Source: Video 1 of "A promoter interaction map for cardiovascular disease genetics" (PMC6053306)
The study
The authors map long-range contacts between gene promoters and distant DNA in human induced pluripotent stem cells (iPSCs) and in cardiomyocytes made from them, as a resource for interpreting non-coding variants linked to heart disease.

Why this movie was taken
It is part of the quality control of the cardiomyocyte cultures. Human iPSC line 19101 (reprogrammed from lymphoblastoid cells) was differentiated in a dish with a GSK-3 inhibitor (CHIR-99021, day 0 to 1) and then a Wnt inhibitor (Wnt-C59, day 3 to 5). Lactate medium without glucose was used from day 15 to select cardiomyocytes. The movie shows a culture at day 20, the day of harvest. It is a single transmitted-light view; no fluorescent marker or stain is mentioned, and no stimulation is described. The file has 450 frames; the frame interval, magnification and scale are not given, and no clock or scale bar is visible in the first and last frames.

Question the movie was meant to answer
How do the differentiated cells look and behave at the end of the protocol, and is there any movement in the culture and, if so, where and with what pattern in time?

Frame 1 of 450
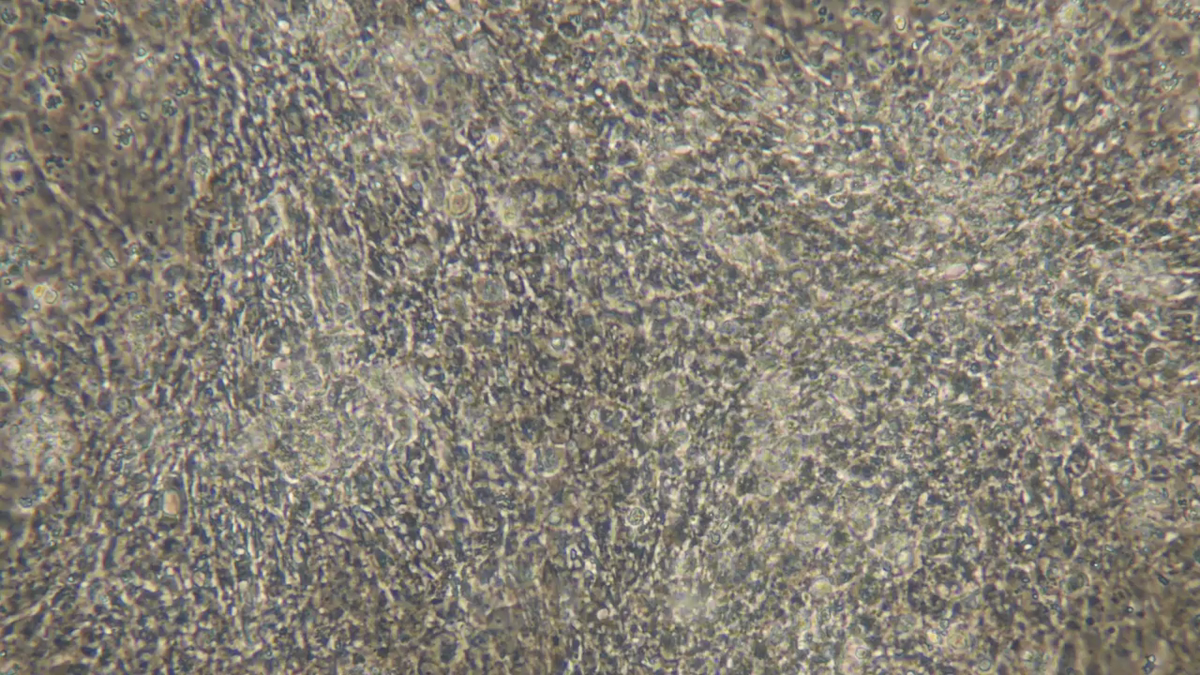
These cells are human iPSC derivatives at day 20, pushed first toward mesoderm by GSK-3 inhibition, which activates Wnt signalling, and then toward the cardiac lineage by blocking Wnt. Lactate medium without glucose should since have favoured cardiomyocytes, which can oxidise lactate, over cells that depend on glycolysis. In such cultures, cardiomyocytes typically depolarise spontaneously, admit calcium through L-type channels, release more from the sarcoplasmic reticulum and shorten their sarcomeres. Gap junctions carry the excitation between neighbours, so a well-coupled sheet can twitch together without a stimulus. The movie can test for that directly: rhythmic, shared displacement would point to working contractile and electrical machinery, whereas slow, unsynchronised movement would suggest crawling or drift.

At this moment the cells form a dense, confluent layer with no large gaps, so mechanical contact is extensive. Many are elongated and lie alongside their neighbours in streams whose direction changes across the culture, and paler, less sharply resolved patches are probably places where cells pile up. Scattered round, refractile bodies on the layer are probably dead or detached cells, plausibly casualties of selection. Unlabelled contrast shows neither sarcomeres nor cell identity, and a single frame cannot tell whether the layer is resting or contracting.

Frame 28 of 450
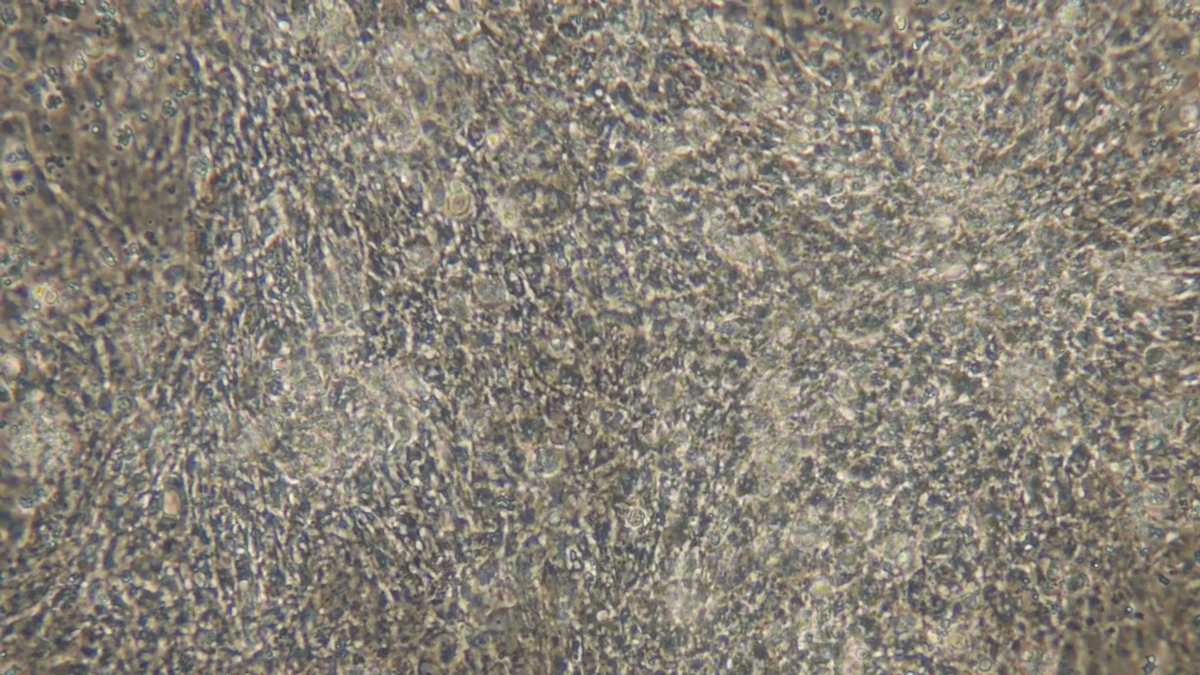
The cardiomyocytes beat once here, and they are still partly contracted when the interval ends. The layer is already moving at frame 1: central cells swing one way, furthest at about frame 4, and are home by about 9 or 10, possibly the end of an earlier beat. They hold nearly still only from about frame 10 to 13. At frame 14 the central cells smear in motion, and by 15 to 16 they have shifted together, opposite to that first swing, while cells near the left margin move less than half as far. A knock to the dish would shift everything equally, and crawling would not reverse this way.

Underneath, an action potential probably spread through gap junctions and triggered calcium release, letting myosin shorten the sarcomeres. Recoil is fast at first and then slow. At frame 28 the typical displacement is still about 40% of its peak, and tissue in the right half remains drawn together. Calcium reuptake by SERCA is therefore probably incomplete in some cells, or their tension outlasts it. One beat does not establish a rhythm, and its origin cannot be located.

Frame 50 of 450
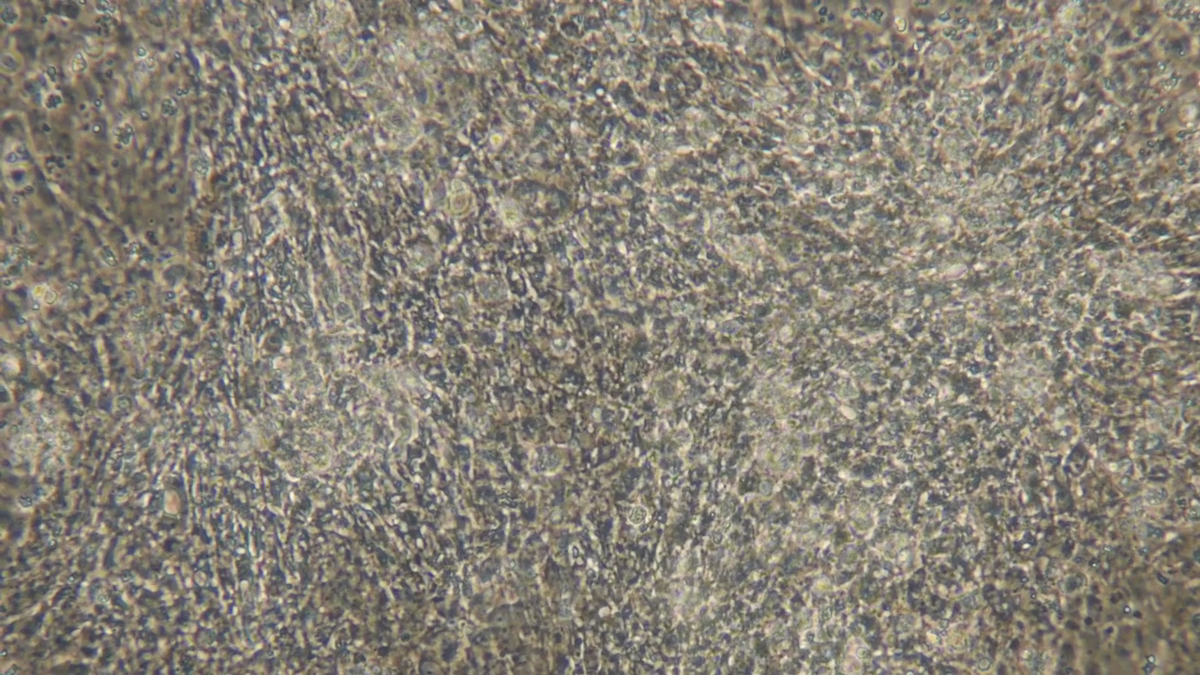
The cardiomyocytes relax in a second coordinated movement and then contract again. From frame 28 to about 35 the central cells swing away from rest, opposite to the beat, furthest near 31, and return. Only from about 36 to 39 is the whole sheet still. At frame 40 it contracts, 26 frames after the first onset, and central cells peak by 41 to 42. By 44 to 46 they have recoiled along the main axis but sit toward the right half. At frame 50 many cells, especially in the right half, remain displaced.

The swing is slower and smaller than the beat. It is probably uneven relaxation: during it the drawn-in tissue in the right half lengthens first, while tissue in the left half stays compressed for longer and pulls the centre toward it before letting go. A separate second contraction or aftercontraction is less likely but not excluded. Other human iPSC cardiomyocyte monolayers on rigid plastic or glass also show such multiphasic motion despite uniform action potentials (PMC9299844). A round, refractile cell is carried through both movements, so it is probably a passive passenger. Without a frame interval, the rate remains unknown.

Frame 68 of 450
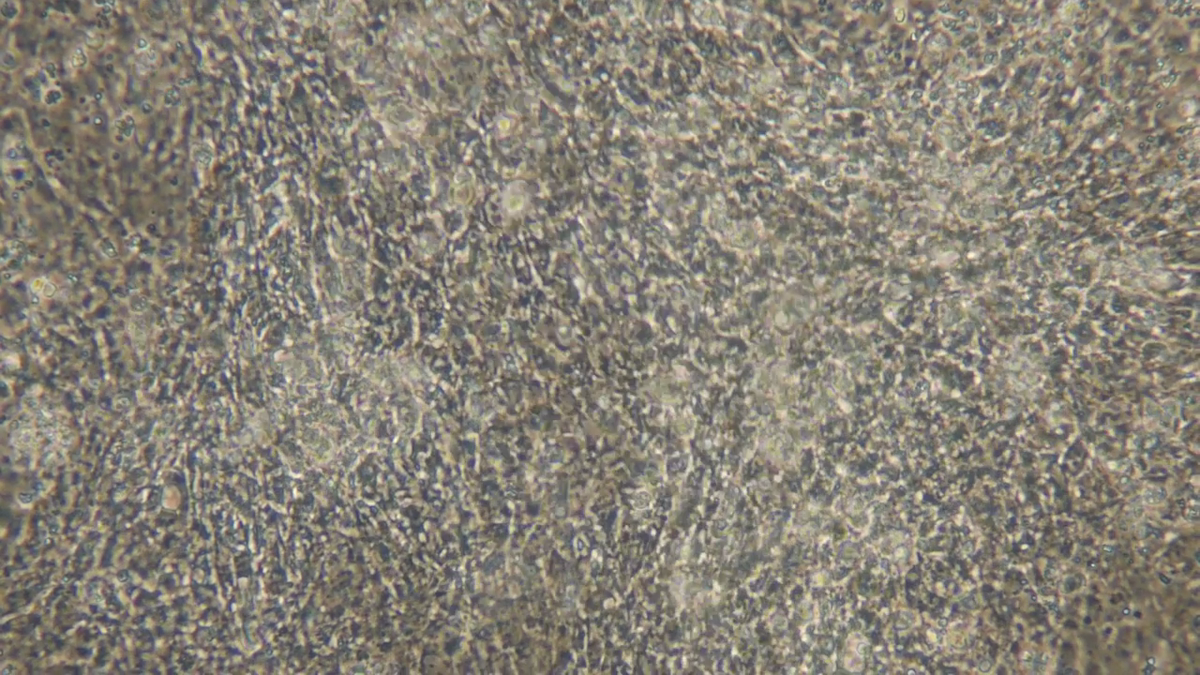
The cardiomyocytes finish their second beat, rest briefly and contract a third time, so the beating now looks regular. Cells in much of the sheet stay partly displaced to about frame 54. The opposite swing then recurs, furthest at about 57, and the layer is home by about 61 or 62. It holds still to 66 and contracts at 67. Onsets at 14, 40 and 67 are 26 and 27 frames apart, as expected for a steady pacemaker, probably cells whose membrane drifts to threshold between beats.

The swing's return at the same delay ties it to the beat and supports late relaxation. During it the right half lengthens before the left half, so the centre is briefly stretched between them. Contracted or unevenly relaxing time therefore occupies most of each cycle, and full mechanical rest lasts only about five frames.

The shift from rest takes about two frames, as expected if calcium release switches on many sarcomeres almost together. Central cells move furthest; the left margin and far right edge move much less. Some cells may be pulled passively, so displacement alone cannot map which cells contract.

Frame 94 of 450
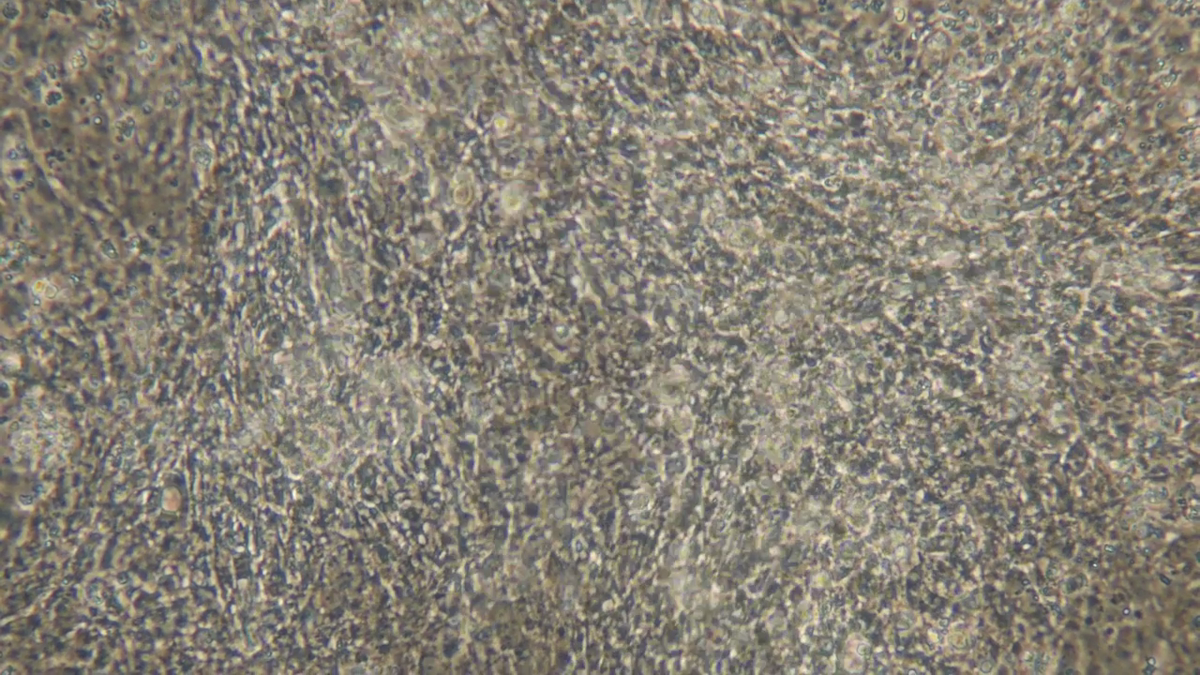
The cardiomyocytes relax from their third beat in two steps and start a fourth. By frame 72 the central cells have recoiled along the main axis but sit toward the right half, and they settle slowly to about 80. Tissue in the right half stays drawn in meanwhile. From about 81 to 88 the sheet goes through the opposite swing, furthest near 83, as that tissue lengthens and the left half lets go later. Only from about 89 to 92 is it still.

This order suggests that calcium falls, or tension fades, at different times in different groups of cells. In paced iPSC cardiomyocyte sheets, relaxation also had a fast and a slow phase, attributed to calcium reuptake and then extrusion (PMC7511828). Whether calcium explains the two steps here cannot be seen.

The fourth beat starts at frame 93, and by 94 the central cells and the round passenger cell are displaced along the same axis and about as far as at 68. This repeatability suggests the same contractile and anchoring layout each time. Four onsets give a mean cycle of about 26 frames, as expected from a steady pacemaker.

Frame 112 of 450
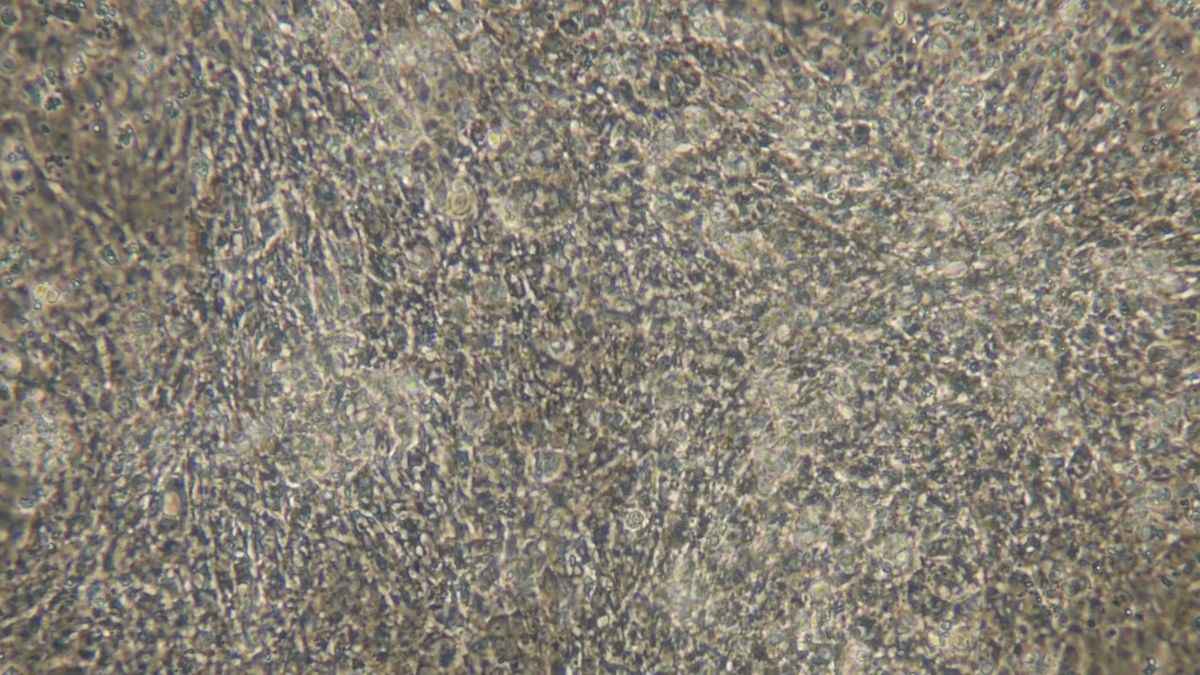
The cardiomyocytes relax from their fourth beat and are still doing so at the end of the interval. Between frames 94 and 97 the central cells regain most of their main-axis displacement and their outlines sharpen, as expected when crossbridges detach and the strained layer springs back. At 97 they sit toward the right half and then slide back. Central cells are near their resting position by about 103 to 107, but cells in the right half remain drawn in. From about 108 to 112 the opposite swing recurs, furthest near 110, and at 112 it is only partly reversed.

The path is therefore a loop, not a simple reversal. As the first shift fades, tissue right of centre becomes most compressed, so the sideways move probably reflects cells there pulling harder or longer. During the later swing that tissue lengthens while the left half is still compressed, which draws the centre the other way. Force seems to pass from one part of the layer to another as relaxation proceeds. Uneven stiffness or anchoring could contribute, and conduction direction remains unknown.

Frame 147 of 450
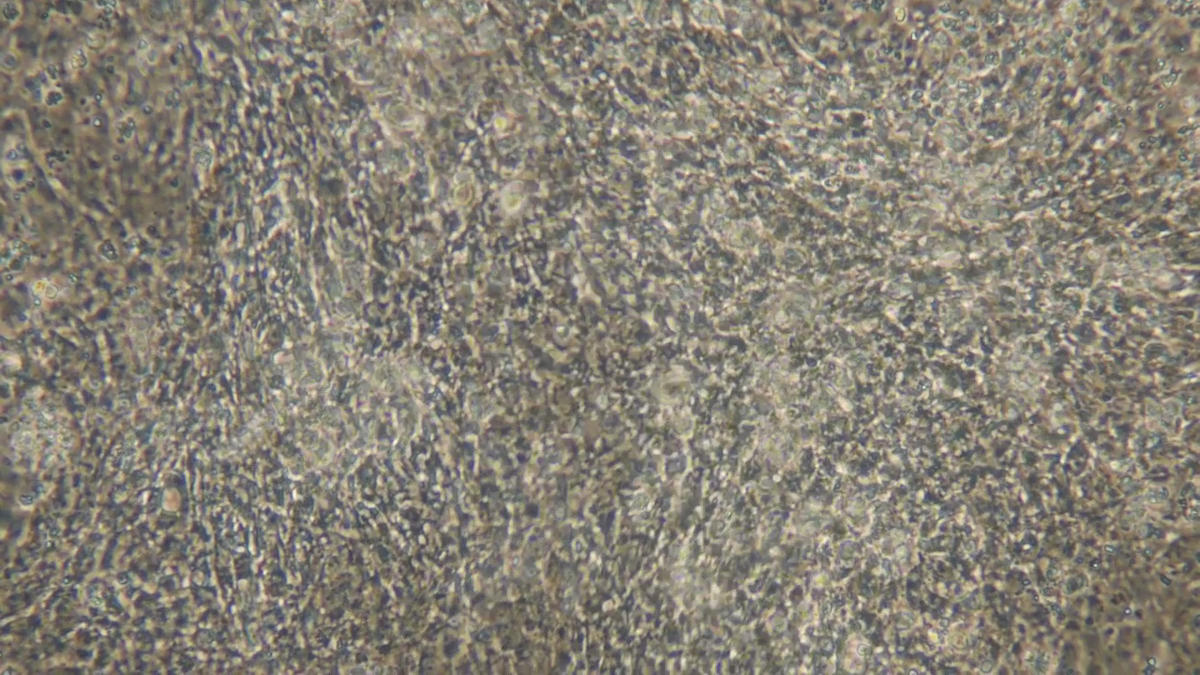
The cardiomyocytes finish relaxing, complete a fifth beat and begin a sixth. The swing left over from the fourth beat ends by about frame 115, and the sheet rests to 119. The fifth beat starts at 120 and peaks by 121 to 122. By 124 the central cells and round passenger cell have recoiled along the main axis but sit toward the right half. Central cells are nearly home by 129, yet the right half is still drawn in. The opposite swing runs from about 134 to 141, furthest near 136, before rest at about 142 to 145.

The sixth beat begins at 146, and by 147 the central cells are strongly displaced with softened contrast, while the left margin moves much less. Six onsets give intervals of 26 or 27 frames, consistent with a steady pacemaker.

Contraction, sideways recoil, slow settling and opposite swing now recur in the same order each cycle. That makes the sequence a reproducible property of this layer, probably from cells that shorten and relax for different lengths of time, rather than a quirk of one beat.

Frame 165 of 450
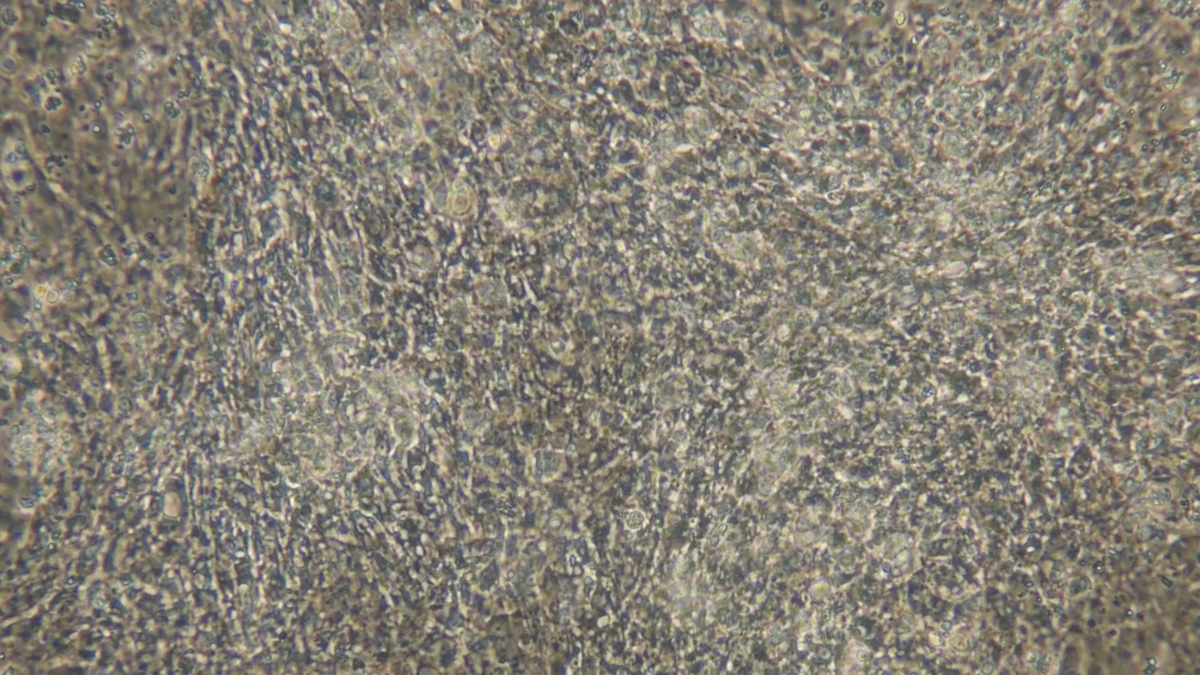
The cardiomyocytes relax from their sixth beat, and at frame 165 they have not quite finished. By frame 150 the central cells have regained most of their main-axis displacement, and a dark-rimmed rounded structure beside the bright round cell, hard to make out at 147, is becoming distinct again. That fits tissue flattening back into focus as calcium falls and crossbridges detach.

The sideways loop recurs, and its order is clearer. As the main-axis shift shrinks, a small refractile body riding on the sheet moves further toward the right half, then drifts back by about 156 to 159. Viscous recoil from a single pull would not readily produce that increase. Tissue right of centre grows more compressed at this stage, which favours cells there whose tension peaks or fades later, although uneven anchoring could also redirect the recoil.

The pause that follows is not still. From about 161 the opposite swing carries the central cells away again, furthest near 163, and they are on the way back at 165. The right half releases first, so the layer is probably completing uneven relaxation and not firing an extra beat.

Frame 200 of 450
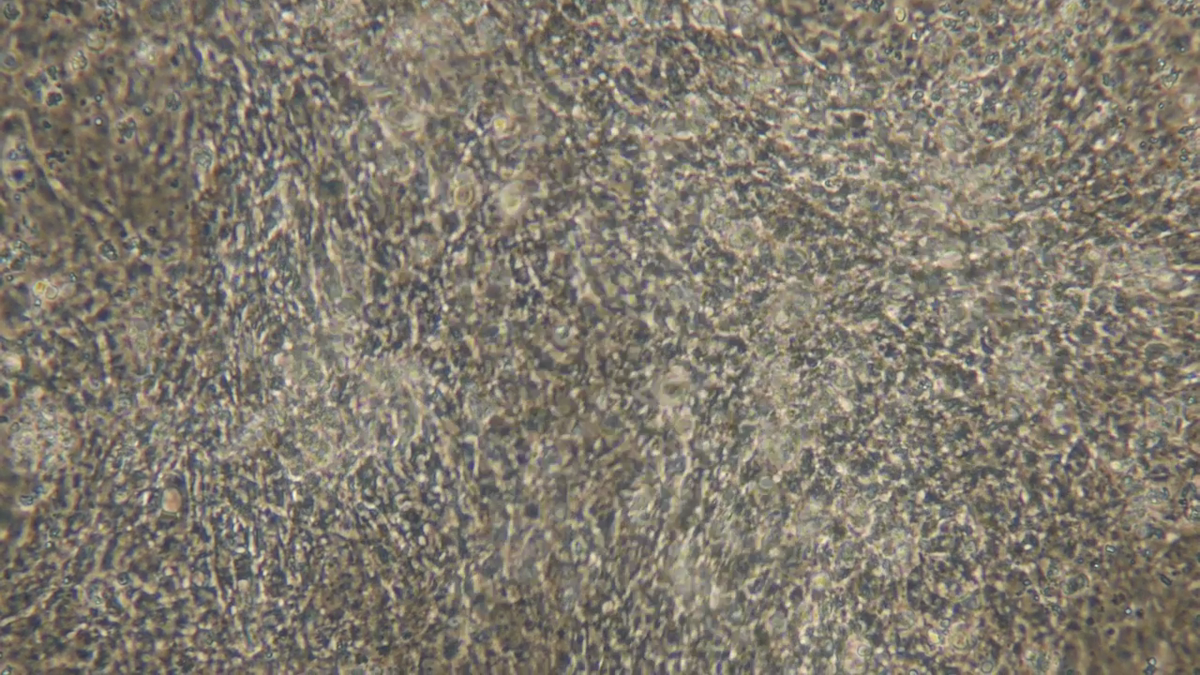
The cardiomyocytes complete a seventh beat, relax in stages and begin an eighth. The previous swing ends by about frame 168, the sheet rests to 172 and contracts at 173. By 177 the small refractile body sits toward the right half with little main-axis shift, so the sideways recoil has recurred. Central cells are nearly home by 183, the right half is still drawn in, and the opposite swing runs from about 187 to 194, furthest near 189 to 190. Rest follows at about 195 to 199. Eight onsets, all 26 or 27 frames apart, show no extra or dropped beat, as expected from a steady pacemaker with reliable capture.

By frame 200, the eighth onset, the central cells are strongly displaced, while the left margin moves little so far. The dark-rimmed structure beside the bright round cell blurs, yet a pale rounded cell lower in the central sheet stands out. Motion blur alone would not bring a structure out, so shortening cells, roughly constant in volume, probably also thicken and lift or tilt neighbours through the focal plane.

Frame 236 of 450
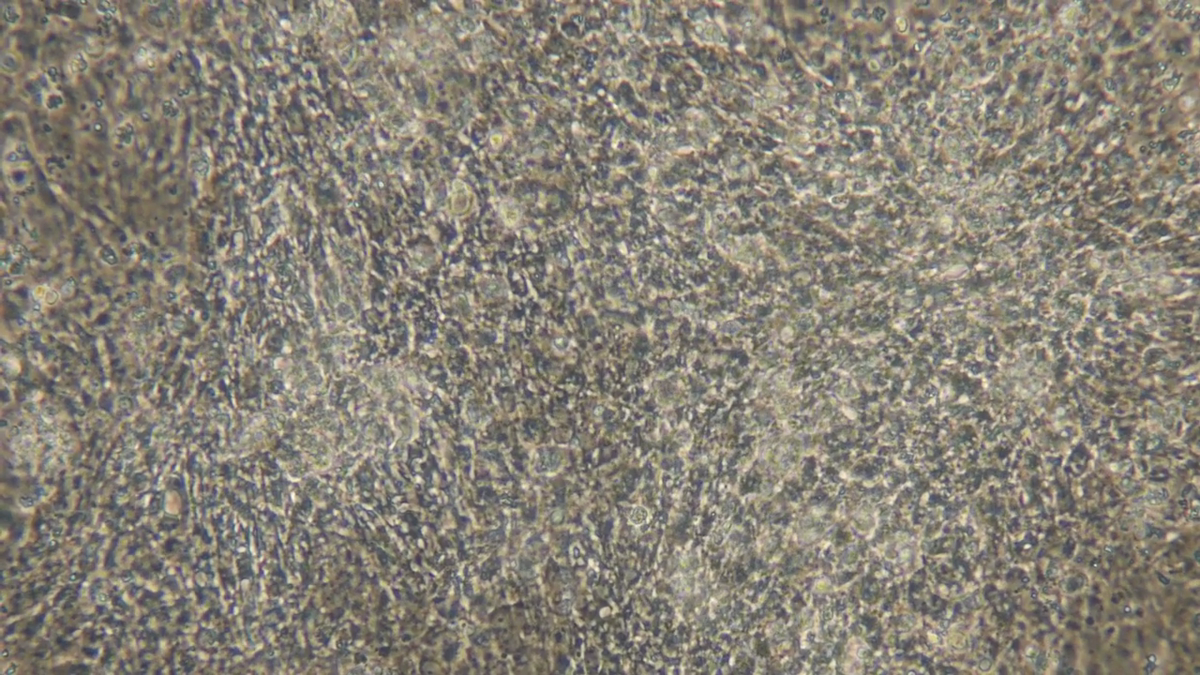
The cardiomyocytes relax from their eighth beat and go through a ninth. At frame 209 central cells are nearly back, but the right half is still drawn in. The opposite swing then runs from about 213 to 220, furthest near 216, and the sheet rests only from about 221 to 225. At frame 226, the first of the new beat, central cells smear into streaks along the main axis while cells at the left margin stay sharp. The tissue therefore moved appreciably within one exposure on the upstroke, and the dish was not shaken. That fits fast, nearly synchronous crossbridge force. Some of the softened contrast in earlier beats may be motion smear as well as defocus.

By 229 the small refractile body has moved toward the right half even as its main-axis shift shrinks, repeating the sideways loop. It is nearly home at 236, but many right-half cells are not, so settling is far slower than the onset and the layer as a whole is still contracted or unevenly tensed.

Nine onsets keep the cycle at 26 to 27 frames. Steady timing and a similar path suggest stable pacemaking and calcium cycling, with no sign of fatigue.

